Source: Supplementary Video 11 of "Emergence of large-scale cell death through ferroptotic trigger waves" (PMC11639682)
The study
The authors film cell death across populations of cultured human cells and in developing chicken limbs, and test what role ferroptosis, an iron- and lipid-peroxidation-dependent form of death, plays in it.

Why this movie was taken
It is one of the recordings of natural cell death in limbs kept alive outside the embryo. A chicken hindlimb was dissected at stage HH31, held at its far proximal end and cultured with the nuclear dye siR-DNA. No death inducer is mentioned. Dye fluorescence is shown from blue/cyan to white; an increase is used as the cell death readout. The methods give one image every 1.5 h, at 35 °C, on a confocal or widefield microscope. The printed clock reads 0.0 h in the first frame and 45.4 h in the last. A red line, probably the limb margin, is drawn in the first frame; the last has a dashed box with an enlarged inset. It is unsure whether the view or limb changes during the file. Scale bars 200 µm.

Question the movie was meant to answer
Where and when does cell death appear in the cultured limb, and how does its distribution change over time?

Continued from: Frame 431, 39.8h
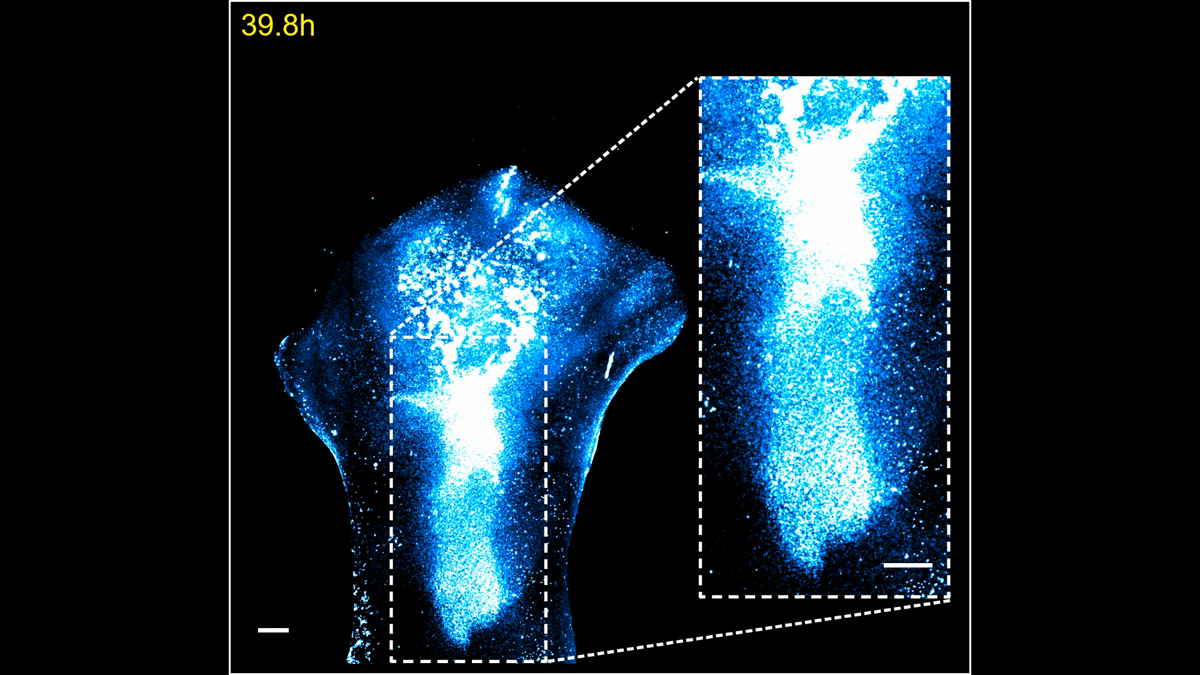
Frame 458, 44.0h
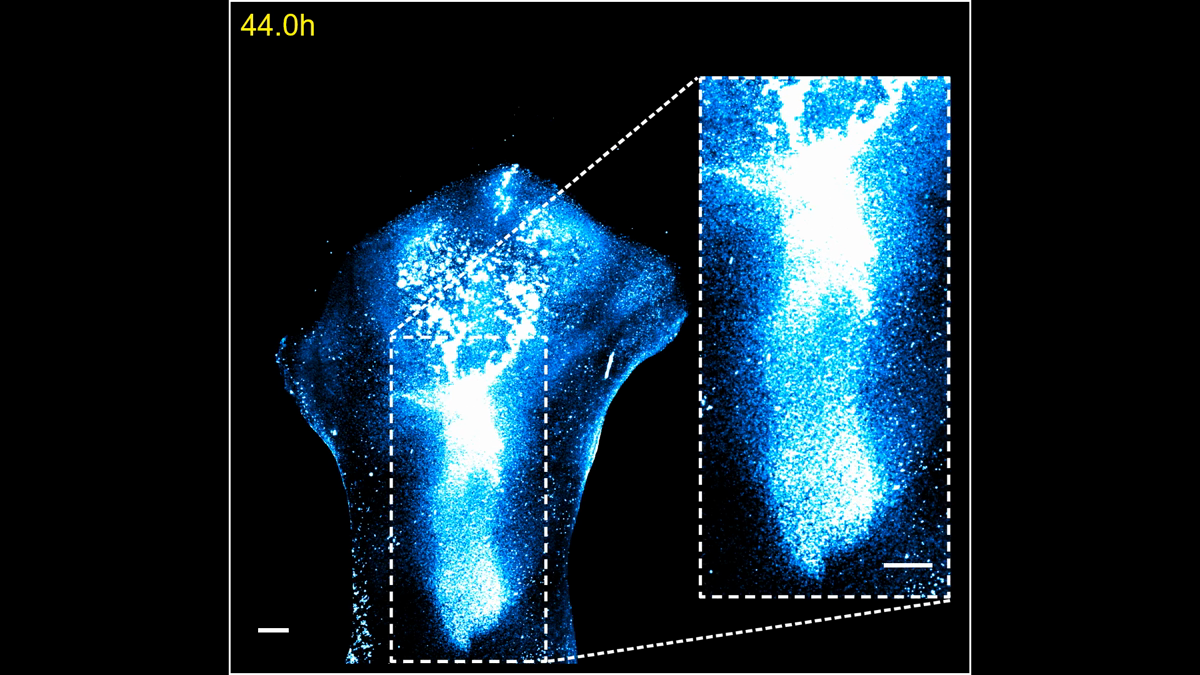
Death at the shank's leading end is still nearly stalled, while cells recruited earlier continue to mature and the flanks fill slowly. Over 4.2 h the projection's tip gains only about 30 µm, again near 0.1 µm per minute. The arm changes more: its brightest nuclei form a larger, more continuous patch and its proximal edge rounds out slightly, so late-recruited cells there are probably still condensing chromatin or losing membrane integrity.

Fine nuclei also thicken beside the column, most clearly on the flank nearer the lengthwise band, and the spur beside the core broadens. Slow sideways recruitment therefore persists where lengthwise spread has almost ended, although scattered light from the bright column may add to this haze. Cells ahead of the tip remain mostly unlabelled, still favouring a weakened signal or less sensitive tissue.

In the foot, the bright tracks around the oval thin and the clumps separate slightly further, consistent with DNA breakdown or clearance, while the core stays intense.

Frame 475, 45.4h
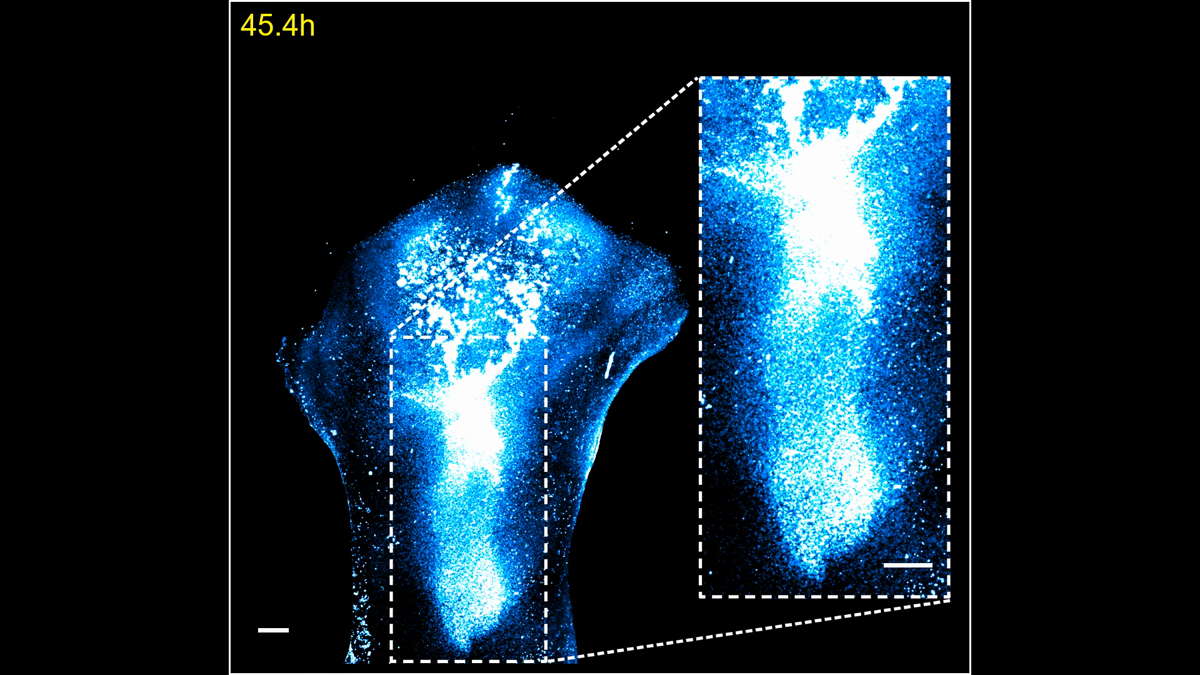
Death at the shank's leading end takes no measurable new ground in the last 1.4 h: the projection's tip and the arm's proximal edge hold to within about 10 µm, and the arm's bright patch is essentially unchanged. Fine labelling thickens slightly along the column's flanks and on either side of the clumped foot zone. Slow sideways recruitment may therefore continue, although scattered light could add to this haze.

The imaged shank ends only about 70 µm beyond the tip, so my inference of less sensitive cells ahead rests on a narrow strip of tissue. The near-stall is real, but its cause remains open.

Death ends as one continuous zone from central foot to shank, but it was assembled from several sites: the distal shank core, the ankle patch before its link to the core formed, and the faint nuclei beside the shank band that labelled ahead of the main front. The clumped shank debris never seeded a zone. Local ordered spread from several origins fits a relay, probably by lipid peroxidation, that fades or meets resistance. It also fits tissue-specific timing or hypoxia, which siR-DNA cannot separate; blocking ferroptosis would test it.

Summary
The cultured hindlimb kills cells regionally, from several sites and in bursts and pauses. At 0 h, labelled cells were scattered: distal ectoderm, a digit streak, a shank cluster and a lengthwise band. By 2.7-4.1 h, nearly every nucleus in a distal shank patch had labelled, and a second patch beside the ankle was filling before any labelled strip linked the two. A carpet then crossed into the foot by 8.2 h, its dense part at roughly 2 µm per minute with sparse faint nuclei far ahead, and a strip reached toward one digit by 10.9 h. Advance paused from about 12 h while recruited foot cells brightened and clumped, although the foot was also tilting through focus. Very faint nuclei appeared beside the shank band from about 16 h; between 19 and 26 h these and the core's fringe merged as death ran up the shank in a bounded column, which widened around 30 h and nearly stalled after 32.9 h. Foot labelling broke into clumps late, probably through DNA breakdown or clearance. Cells seem to label faintly, then intensify as chromatin condenses or membranes fail. Ordered local spread fits a relay, perhaps lipid peroxidation, starting at more than one place, but timed or hypoxic death remains possible.

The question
Largely answered for position and time. Coherent death first appears in the distal shank by 2.7-4.1 h, with a separate focus beside the ankle by 4.1-5.5 h. It occupies the central foot (5.5-10.9 h), intensifies there (15.0-20.5 h), then extends up the shank (20.5-32.9 h) and nearly stalls through 45.4 h. The 5.5, 10.9, 20.5, 32.9 and 45.4 h frames show this sequence. The proximal shank record is the firmer part because that tissue stays fixed; the distal shank shifts by about 100 µm before 15 h, foot timing is blurred by shift and tilt, and the most distal ectoderm leaves view. Another limb in the same study (Supplementary Video 10) also labels in the foot first and then in a shank column from about 20 h, so the late shank phase is not unique to this limb. Neither recording has an inhibitor or a second death marker, so they cannot show whether this is normal developmental death, a culture effect, or ferroptosis. The dye itself causes DNA damage responses in cultured human cells (PMC5962532).

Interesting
1. Death began at more than one place. The ankle patch filled while the tissue joining it to the core was nearly dark, and faint nuclei beside the shank band preceded the main front there. I am fairly confident of this in the imaged plane; connections at another depth are possible. Ferroptotic waves in cell sheets are reported to travel at about 5.5 µm per minute (PMC13503882), faster than most spread here, so slower fronts may reflect tissue or several local starts. Test: three-dimensional imaging of lipid peroxidation, with ferroptosis or caspase inhibitors.

2. Conspicuous early labelling predicted poorly where death would spread. The clumped shank debris recruited no obvious neighbours, while loose, dimmer groups in the shank and ankle became dense zones. The clumps may be apoptotic remains, which need not spread. The observation is firm, the explanation a guess. Test: co-stain for cleaved caspase-3 and lipid peroxidation.

3. Death crept only slowly past the core's proximal border for many hours, then broke through at 19-22 h. Tissue there may resist until antioxidants or oxygen run low. I am confident of the delay, not the cause. Test: map tissue markers and glutathione, vary oxygen, or cut the tissue ahead of the front.

4. An oval in the foot labelled late, nearly matched the core by 26-28 h, then dimmed from about 31 h between bright tracks. Delayed death followed by DNA loss fits best; another depth is possible. Confidence is moderate. Test: SOX9 or collagen II staining and a second death dye.

